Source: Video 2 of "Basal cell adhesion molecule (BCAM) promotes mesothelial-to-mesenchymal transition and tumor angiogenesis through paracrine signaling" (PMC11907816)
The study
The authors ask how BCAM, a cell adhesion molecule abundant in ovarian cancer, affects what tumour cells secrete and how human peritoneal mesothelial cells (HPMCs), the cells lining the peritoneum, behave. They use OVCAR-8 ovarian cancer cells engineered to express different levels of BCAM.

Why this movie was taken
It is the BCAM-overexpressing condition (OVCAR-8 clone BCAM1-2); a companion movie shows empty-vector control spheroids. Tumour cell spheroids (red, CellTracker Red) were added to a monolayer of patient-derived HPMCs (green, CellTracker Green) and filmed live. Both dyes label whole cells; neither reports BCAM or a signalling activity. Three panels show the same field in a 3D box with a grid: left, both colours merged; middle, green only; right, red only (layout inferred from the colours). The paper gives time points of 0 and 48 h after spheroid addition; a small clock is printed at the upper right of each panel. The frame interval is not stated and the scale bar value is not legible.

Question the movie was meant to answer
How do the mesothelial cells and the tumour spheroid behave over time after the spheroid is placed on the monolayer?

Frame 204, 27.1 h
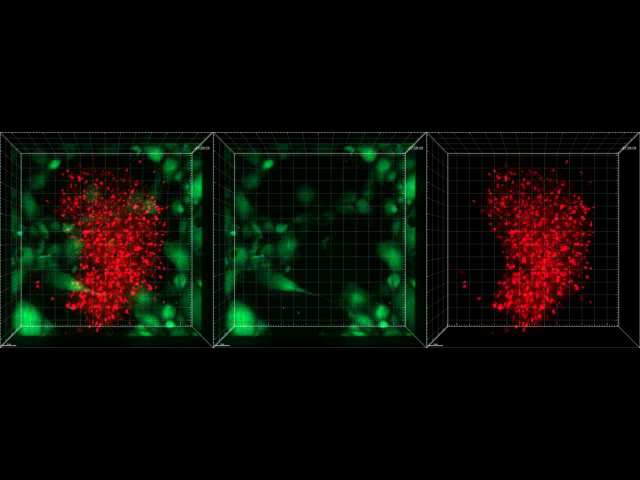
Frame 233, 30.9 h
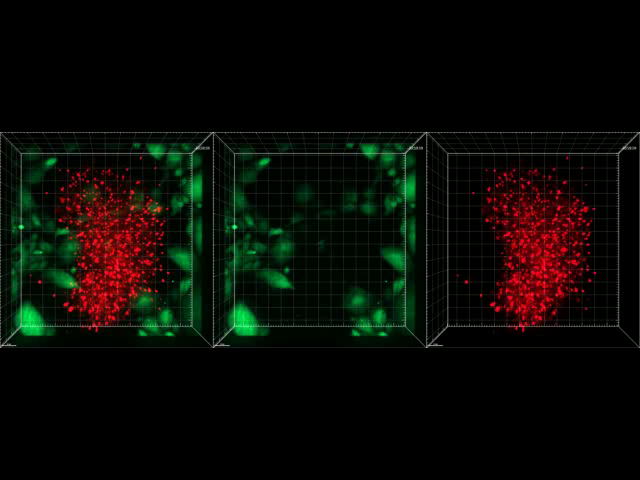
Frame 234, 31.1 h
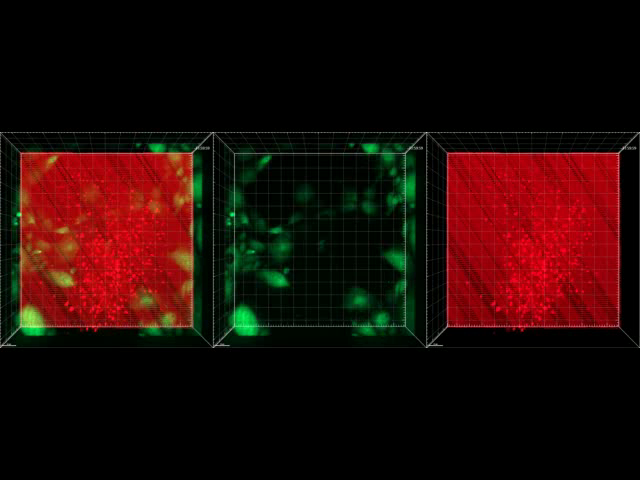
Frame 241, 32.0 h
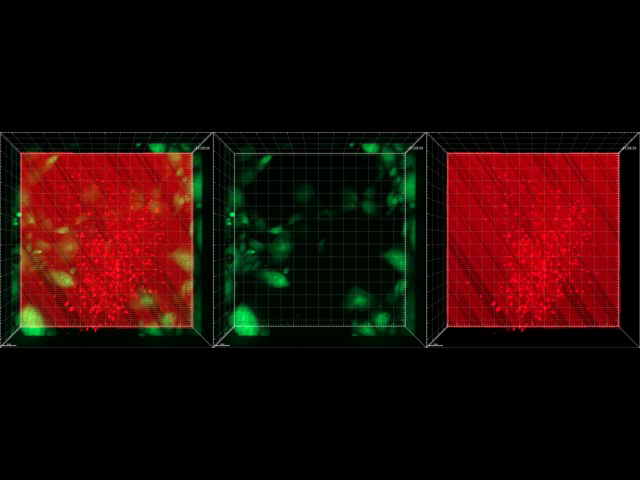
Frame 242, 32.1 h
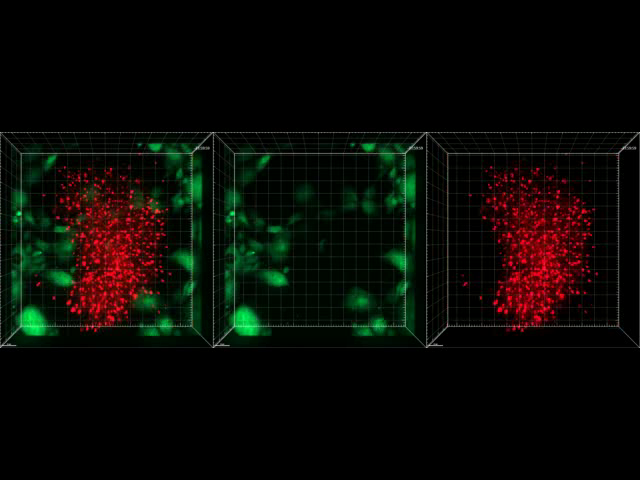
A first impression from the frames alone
One lone OVCAR-8 cell creeps steadily outward for about a day. Seen: a bright tumour cell stands just ahead of the margin by about 24 h. It then moves outward in nearly every later image, by roughly a tenth of the field width by eye, while the main edge behind it advances much less. The notes describe detached cells but not this slow, persistent path. Inference: it may be an early invading cell on bared matrix, or it may ride on receding HPMCs or matrix. Its steadiness argues against random jostling. It is the best candidate here for active tumour dispersal, although mass spreading is absent.

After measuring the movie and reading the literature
One tumour speck drifts outward; cause unknown
A small tumour-dye-labelled object does drift outward from the tumour mass for about a day, but it is one of several such objects, the control movie has them too, and nothing measured shows that it is actively invading or being led by retreating mesothelial cells.

When an ovarian tumour spheroid settles on mesothelium, the mesothelial cells (HPMCs) retreat; the question is whether single tumour cells also leave under their own power. The test that could have made this finding interesting came out against it. I first thought that outward-moving objects trail retreating HPMCs. Across 25 detached tracks in the BCAM movie, 5 moved at least 10 pixels outward; all 5 had an HPMC close ahead, but so did 15 of the other 20 and 88% of points on the margin. In only 2 of 5 did that HPMC retreat, no more than the 46% expected at the margin, and outward distance did not follow retreat (rho 0.28, p 0.17).

The first reader's object itself is real. It stands at the mass edge by 18 h, is clear of it by 24 h, and moves about 17 pixels outward by 48 h, a tenth of the box face. The mass interior shifts no more than 1.5 pixels and its left edge about 4, so drift is not the cause. A rise in depth would have to cross nearly the whole box, and more than the box when counted from 18 h.

The description needs narrowing. The path is persistently outward (21 of 24 hourly steps) but wanders vertically, with straightness about 0.5. It is not lone: another object at the upper right travels at least as far. It was chosen because it was farthest, and ranks in the top 1.4% of 356 tracks by net speed. It is only 2-3 pixels wide and dim, so a fragment cannot be excluded.

The cause is open. Early on the object sits beside one retreating HPMC and their sideways steps correlate, but vertical steps do not clearly, and another HPMC fits as well or better. Later it moves almost 6 pixels after that HPMC's edge has stopped, although that cell is cropped by the volume edge. Slow crawling, passive carriage and ordinary rim jostling all remain possible.

The control movie has such objects too: 3 of 50 detached tracks move at least 10 pixels outward, and its fastest tracks are no slower. With one field each, no BCAM effect follows.

The paper uses these movies only for HPMC retreat; its stills show scattered specks in both conditions without comment. Spheroid dispersion by BCAM and disaggregation on mesothelium are already published. This is a minor instance of a known event.

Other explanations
1. Active, self-driven invasion (~20%). For: MSD exponent 1.42; moves 5.8 px more after the neighbouring HPMC edge has stopped, though that HPMC is cropped at the volume edge. Against: slow, wandering y-path, dim and small, no protrusion resolvable.
2. Wholly passive carriage on retracting matrix or HPMC, incl. debris or apoptotic fragment (~20%). For: small and dim; early co-motion. Against: not the HPMC's track (-17 v -11 px, then 0 v -5.8 px); local green at background; no link between outward movement and retreat over 25 tracks. Freely floating debris is unlikely given small steps for 30 h.
3. Rise in depth mimicking outward motion (~5% as sole cause). Radial distance grows x1.23 over 24-48 h and the whole box depth gives 213/171=1.25, so nearly the full box would be needed; from 18 h it is ~1.4, beyond the box; the detour is non-radial. A partial contribution remains possible.
4. Drift or display artefact: rejected.
5. Extreme of random jostling chosen by eye (overlaps with the best explanation): top 1.4% of 356 means about five others are as fast.
6. Led or towed by retreating HPMCs as a general rule: not supported.

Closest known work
Nearest: PMC9842900 (opened in passages): same group and clone; BCAM-OE OVCAR-8 spheroids disperse in collagen (>100% area gain v 10-20% control at 48 h) and clear mesothelium; BCAM lowers undirected motility of single cells. Left over here: one per-object track on a mesothelial layer, with no new mechanism. PMC1397876 (opened in passages): ascites spheroids disaggregate, cells migrating out, on ECM and on live mesothelium; same kind of event, no per-cell tracks, no BCAM. PMC5940803 (passages): SKOV3 spheroid disaggregation and single-cell migration depend on substrate stiffness; no mesothelium. PMC6769856 (passages): KRT14 leader cells in clearance; not detached cells. PMC5982754 (passages): clearance imaging; no escapee tracks in the passages read. Searches 16, 17, 23, 24, 31, 32, 35 showed no closer match in titles and openings.

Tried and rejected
Escapees trail retreating HPMCs as a rule (first draft of this report; base rate 88%, retreat 2 of 5 v 46%, rho=0.28, p=0.17). Global drift. Perspective alone. Hidden inside a green cell. Identical track to the neighbouring HPMC. Lone object. BCAM-specific escape (control 3 of 50, BCAM 5 of 25, one field each). Straight creep. Free tracker of a check (jumped to noise). Checks count tracks with different time bins and minimum lengths, and are not a census; the control summary lines of a check (base rate, correlation) were cut off in the output, so those tests are reported for BCAM only. No micrometre speed is given: the scale bar is illegible.

